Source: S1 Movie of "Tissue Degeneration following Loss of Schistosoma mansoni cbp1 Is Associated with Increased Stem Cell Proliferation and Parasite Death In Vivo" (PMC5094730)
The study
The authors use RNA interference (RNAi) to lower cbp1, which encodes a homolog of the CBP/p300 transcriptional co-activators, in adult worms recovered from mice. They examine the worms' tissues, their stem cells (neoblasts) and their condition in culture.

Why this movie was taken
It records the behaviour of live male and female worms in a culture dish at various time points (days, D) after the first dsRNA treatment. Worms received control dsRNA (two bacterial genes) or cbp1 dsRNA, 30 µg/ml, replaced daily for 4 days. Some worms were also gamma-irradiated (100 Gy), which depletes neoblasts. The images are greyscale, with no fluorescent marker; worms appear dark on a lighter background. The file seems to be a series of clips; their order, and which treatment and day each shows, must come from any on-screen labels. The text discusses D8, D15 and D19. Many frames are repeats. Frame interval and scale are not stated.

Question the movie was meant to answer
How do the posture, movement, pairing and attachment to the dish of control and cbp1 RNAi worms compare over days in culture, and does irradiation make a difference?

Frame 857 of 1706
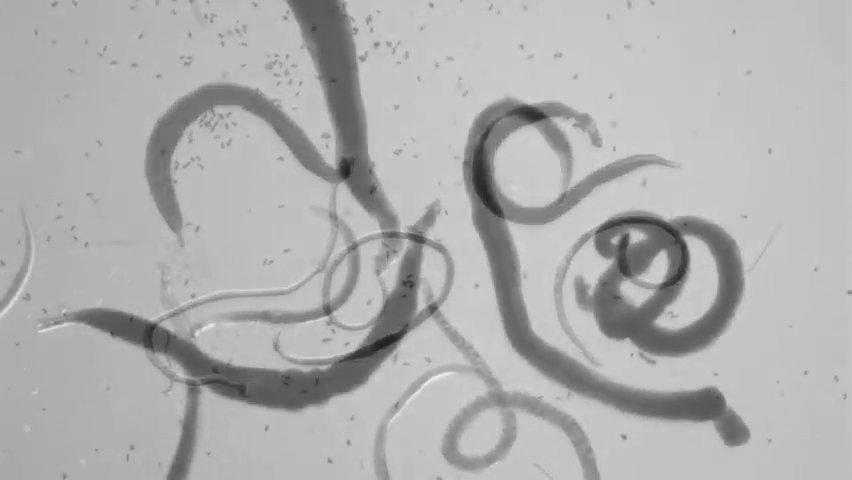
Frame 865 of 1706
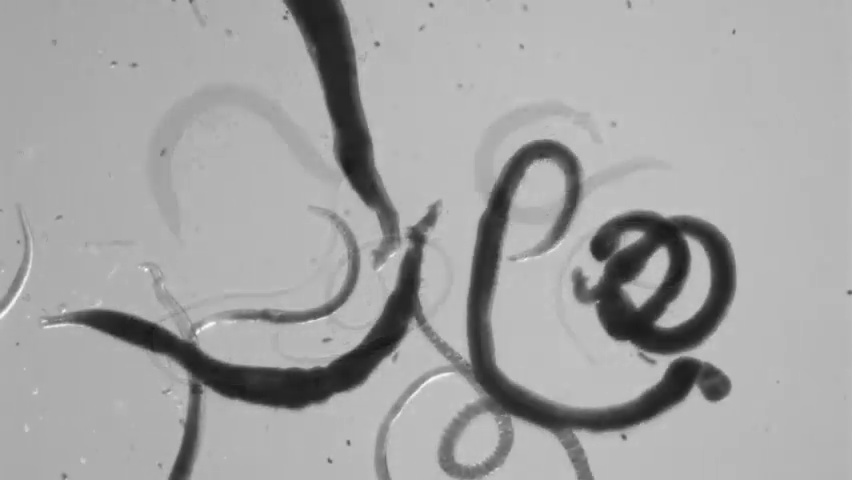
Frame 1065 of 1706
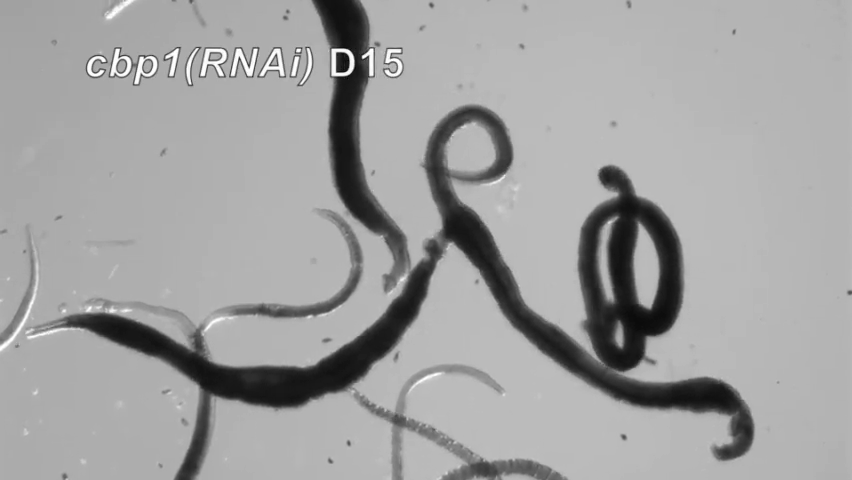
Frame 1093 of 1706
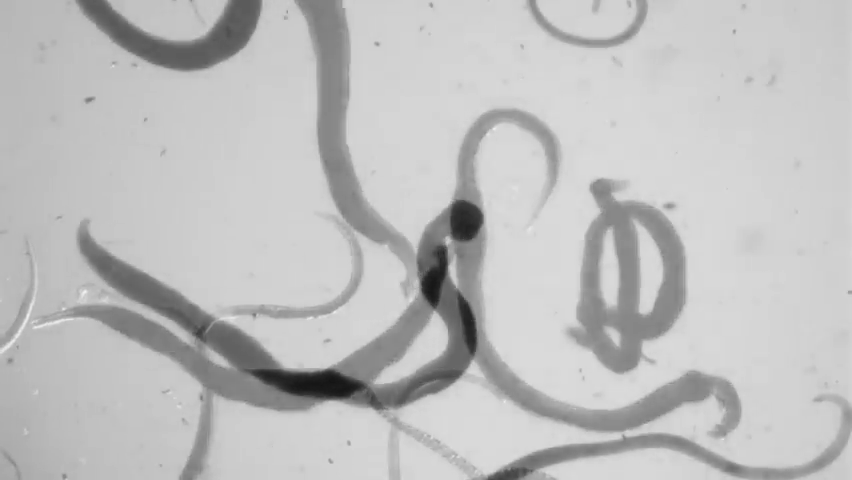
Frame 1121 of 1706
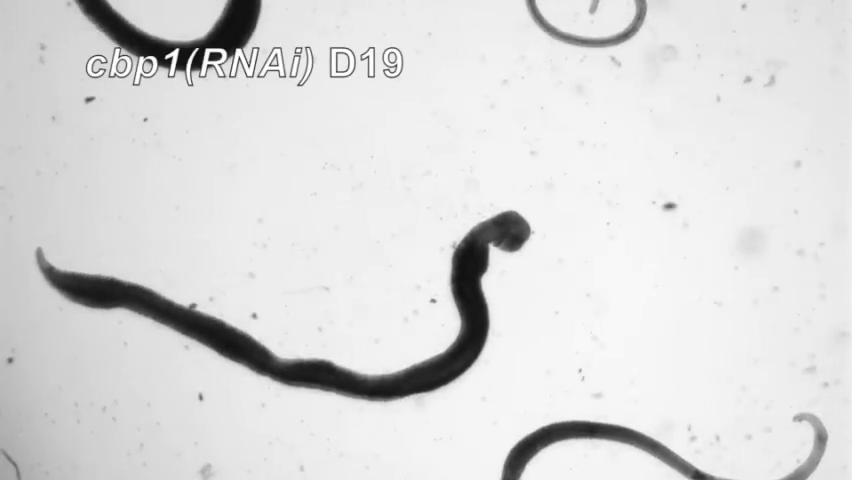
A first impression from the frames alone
One male's front may be clinging to its neighbour, so some apparent grip loss could be pulling between worms. Seen: the lower male's forebody reaches the drifting male's trunk by 971. At 1016 it lies across or under that trunk, with a drawn-out neck behind it and a bulge behind the neck. At 1061-1065 it still meets the same worm, at a swollen part of the trunk, although that worm has changed shape greatly. Inference: the oral sucker or forebody may be holding the neighbour and being stretched by it. If so, this front shift is not independent evidence of weak dish grip, and sucker muscle may still hold onto tissue while failing on plastic. Simple overlap is possible because depth is not resolved.

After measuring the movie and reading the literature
Sick worm's head overlaps its neighbour, not stretched
In one clip of cbp1-depleted parasitic worms, one male's head crosses a neighbour, is not measurably stretched and at one point slides along it, and its front was already drifting before they met, so pulling between worms is not needed to explain the lost grip, although a brief hold cannot be ruled out.

The first reader proposed that, in the cbp1(RNAi) D15 clip, the lower male grips a neighbouring male and is stretched by it, so that its moving front is not evidence of poor grip on the dish. This is one event in one pair of worms. The tip is hidden after 991, depth is unknown and the movie contains no known grip to calibrate against, so adhesion itself cannot be tested.

The meeting is real, and the camera is still. The forebody touches the neighbour at 964-979 and crosses its outline from 991; the body behind the neck bulges around 1006-1024, and the junction later lies at a swollen segment. But contact is not continuous: background separates the worms at 982-985.

No stretching is seen. A dark patch inside the forebody lies 19-22 px from the ventral-sucker knob when free and 18-22 px in overlap, up to 1024, when it is last seen. The neck is as long and narrow before contact as after, apart from one shorter reading. The visible front shortens, as expected if the rest lies over or under the trunk; a pale line across the trunk at 1036-1051 agrees.

The front also slides once. At 1018-1036 the junction moves about 36 px relative to nearby trunk tissue, in 12 of 14 checked seeds (30-42 px). This goes against sustained holding. Against my reading, slip is small afterwards: 13 of 15 seeds at 1036-1057 and 6 of 7 at 1057-1078 stay within 8 px. Both worms are nearly still in the first of these windows, and seeds beside the junction may follow the junction itself, but a late hold is possible.

The consequence for dish grip does not follow. This worm's ventral sucker ranged 31 px in each axis at 871-958, before touching this neighbour, and about 20 px during overlap. In 3 of 3 well-marked control males the ventral sucker moves 0-1 px, including one whose forebody is crossed by an arching neighbour. Among the other cbp1 males tracked, two ranged over 20 px and one only 5 px, so drift is common here but not universal.

The paper already reports lost dish attachment by D8 and uncoordinated movement by D15, and Fig 5A shows this field; S1 and S2 Figs show no behaviour. The nearest outside study scores the same ventral-sucker detachment under kinase modulators (PMC4055629). Verdict: overlap of moving worms, about 80%; a brief hold is unproven and not excluded.

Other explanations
(a) A passing or late hold without effective stretching, about 17%. Late (1036-1078): FOR, 19 of 22 seeds stay within 8 px of the junction although the neighbour changes shape. AGAINST, both worms are nearly still at 1036-1057; seeds next to the junction may track the lower male itself; a seed about 25 px away moves 28-30 px. Early (991-1018): FOR, 9 of 26 seeds slip <8 px, and the knob steps (+9,+5) as overlap begins. AGAINST, 17 of 26 slip more, and pushing gives the same motion.
(b) Sustained clinging with stretching from 971 to 1065, as first proposed, about 3%. AGAINST: gap at 982-985, unchanged neck and visible forebody, slip at 1018-1036. It survives only if the hidden tip alone lengthens.
(c) Camera or stage movement: excluded by still dish particles.

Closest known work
PMC5094730 (opened): same worms and clip; reports loss of dish attachment, which the drift here illustrates; no contact between males discussed in the passages read. PMC4055629 (opened at passages) is the nearest outside paper: scores male ventral-sucker detachment from the plate, tip speed and coiling in S. mansoni under PKC/ERK modulators. Same kind of detachment phenotype; differs in using drugs, and no grip on another worm appears in the passages read. Not opened: PMC6505934 (culture and pairing), PMC3542114 (PKA in suckers and muscle). Five searches turned up no report of a sucker holding a neighbour while failing on plastic. Nothing is left here as an established new result.

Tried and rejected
Single-particle frame-to-frame tracking drifted when worms passed; replaced by fixed templates. First edge and tip measures used a wrong axis at 1006-1024 and were redone. Frames 1000 and 1003 gave no knob fit. Long tracks along the smooth trunk are unreliable (forward-back error up to 9 px); short windows with a 3 px forward-back limit were used instead. Slip from 991 to 1018 is seed-dependent and not relied on. In a check, the C-shaped male's head and the D2 control markers fell on background and are discarded. No positive control for a known grip between worms exists in the movie, so the slip test has not been shown to detect one.

